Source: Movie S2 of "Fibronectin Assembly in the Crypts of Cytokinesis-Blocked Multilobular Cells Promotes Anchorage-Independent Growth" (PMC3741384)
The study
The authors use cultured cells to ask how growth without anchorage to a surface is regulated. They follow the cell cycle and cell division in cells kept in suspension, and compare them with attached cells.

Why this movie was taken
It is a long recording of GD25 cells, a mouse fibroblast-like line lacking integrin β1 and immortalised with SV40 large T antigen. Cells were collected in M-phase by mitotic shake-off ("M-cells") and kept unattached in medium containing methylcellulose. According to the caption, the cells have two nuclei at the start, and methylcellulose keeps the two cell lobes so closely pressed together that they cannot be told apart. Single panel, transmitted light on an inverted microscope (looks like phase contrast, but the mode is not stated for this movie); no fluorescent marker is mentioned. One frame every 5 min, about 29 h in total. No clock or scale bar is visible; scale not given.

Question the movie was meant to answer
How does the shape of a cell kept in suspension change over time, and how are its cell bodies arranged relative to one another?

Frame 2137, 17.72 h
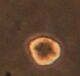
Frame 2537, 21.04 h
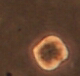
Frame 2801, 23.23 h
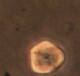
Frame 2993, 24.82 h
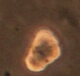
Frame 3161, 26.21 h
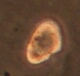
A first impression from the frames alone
At least one sister pair loses synchrony in a single cycle while the cluster stays together. Seen: the two lobes cleave at 15.93 and 16.03 h, almost within one sampling interval. In the next round cleavages come at about 27.3, 28.1 and 28.5 h. Inference: if four bodies entered the round, any three of them include at least one sister pair, and the smallest gap seen is about 0.4 h, so at least one sister pair drifted several-fold further apart than their parents did. This matters because an open cytoplasmic bridge would be expected to keep mitotic entry together. The first pair may have shared cytoplasm and the later ones not, or the shake-off may simply have set the first pair's clock.

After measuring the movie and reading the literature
Linked cells divide together, then less together
In one floating cluster of mouse cells that stay stuck together after dividing, the first two cell bodies split about 5 minutes apart, but in the next round three bodies split 50 and 20 minutes apart, gaps that are within the range reported for unconnected sister cells of another type.

The decisive tests cannot be run here: no nuclear marker, no bridge assay, no other cluster filmed through two rounds, and no sister gaps for separated GD25 cells. What follows concerns one cluster and five cleavages.

GD25 cells kept floating cannot finish abscission, yet they keep cycling, so each cluster is a small family whose bodies stay together. Did a sister pair fall out of step between two divisions?

The divisions are real. After removing repeated frames the file has 350 images at 5 min. In the second round the two bodies round up together and cleave one image apart, at 16.00 and 16.08 h, giving four daughters. In the third, three mothers round up and cleave in turn at 27.42, 28.25 and 28.58 h. A granular body beside the third appears to be a fourth; it has not rounded up by 29.08 h.

The counting argument holds if four bodies were present. Any three of four include a sister pair, so some pair differs by about 20 min or more; if the fourth is undivided, by 50 min or more. No round-3 sister pair could be identified: the bodies merge into a ball for about ten hours. Evidence on the number is mixed. Four daughters were seen, but the remainder after the first mother rounds holds only about 2.5 mother volumes (rough arithmetic on). The automatic lobe counter missed the first two round-3 divisions, so their times are read by eye.

The cause is untested. Ordinary variation suffices: separated leukaemia cells in suspension show sister differences of 2.3 h on average, against which 50 min is small. Those cells differ in type and cycle length. Against this reading, a gap under 10 min has only about a 7% chance on that scale, which leaves room for coupling in the first pair; one pair cannot settle it. Shake-off does not explain it, because sisters share a birth time in both rounds. Bridges do not always impose synchrony: connected worm germ cells divide asynchronously.

The paper concedes the general point, that phases in suspension were heterogeneous, data not shown, though it describes rounds giving four and eight nuclei. Fig. 5A appears to show about five and seven nuclei, as staggered division would give, though overlap could too. Sister timing is not plotted in the figures viewed; Figs 2 and S2 were not opened. Movie S1 is too short to test repetition.

Verdict: cleavage times confirmed in one cluster; sister desynchrony inferred; ordinary variation is the best account, about 70%. A switch from coupled to uncoupled cytoplasm is possible but unsupported.

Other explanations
(1) Cytoplasm shared in the first pair but not later (about 10%). For: gap under 10 min in round 2 (about 7% by chance on the borrowed scale); midbodies retained. Against: bridge patency untested; 1 pair only; Aurora B and CEP55 at the midbody indicate a late stage. (2) Shake-off set the first clock (about 5%). Shake-off aligns different cells; sisters share a birth time in both rounds, so it does not explain closer sister timing in round 2. (3) Fewer than four living bodies entered round 3, or a cleavage was hidden by focus or overlap, so no sister gap can be derived (about 15%). For: the cluster is a featureless ball for about 10 h and lineages cannot be followed; remainder only about 2.5 mother volumes. Against: four daughters seen in round 2; three round-3 mothers plus a residual body.

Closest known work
Nearest opened: PMC3741384 (source, whole text): same movie, heterogeneous phase durations stated without data. PMC6303304 (passages opened): sister cycle differences 2.3 +/- 2.7 h in non-adherent leukaemia cells; same measure, separated cells, wider gaps than seen here. What is left as new is only the timing itself in one linked cluster: about 5 min in one round, 50 and 20 min between bodies in the next. Others: PMC6299096 (passages opened): sister correlation 0.73, cousins 0.34 in colon cancer cells. PMC9822260 (passages opened): models of sister and cousin timing, including mouse embryonic fibroblasts. PMC9669650 (passages opened): germ-cell bridges often go with synchronous divisions, but connected C. elegans germ cells divide asynchronously with their neighbours. PMC7594744 (passages opened): mouse ES sisters keep bridges long after division and exit pluripotency at correlated times; no mitotic gaps found in the passages read. PMC5058720, PMC5823655 (not opened, abstract openings only): adhesion-dependent abscission.

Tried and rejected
Automated lobe count and solidity (marks round 2 as two lobes, never four; misses bodies 1 and 2 of round 3), so its silence elsewhere is not evidence. Circle fitting (usable for isolated mothers only). Watershed areas (poor once bodies overlap). Lineage tracking from round 2 to 3 judged impossible because the four bodies merge into a featureless ball by about 17.4 h. Duplicate frames found and removed. Shake-off as cause of sister synchrony rejected on logic. Searches for mitotic gaps in bridge-linked somatic sisters or binucleates found no direct match.

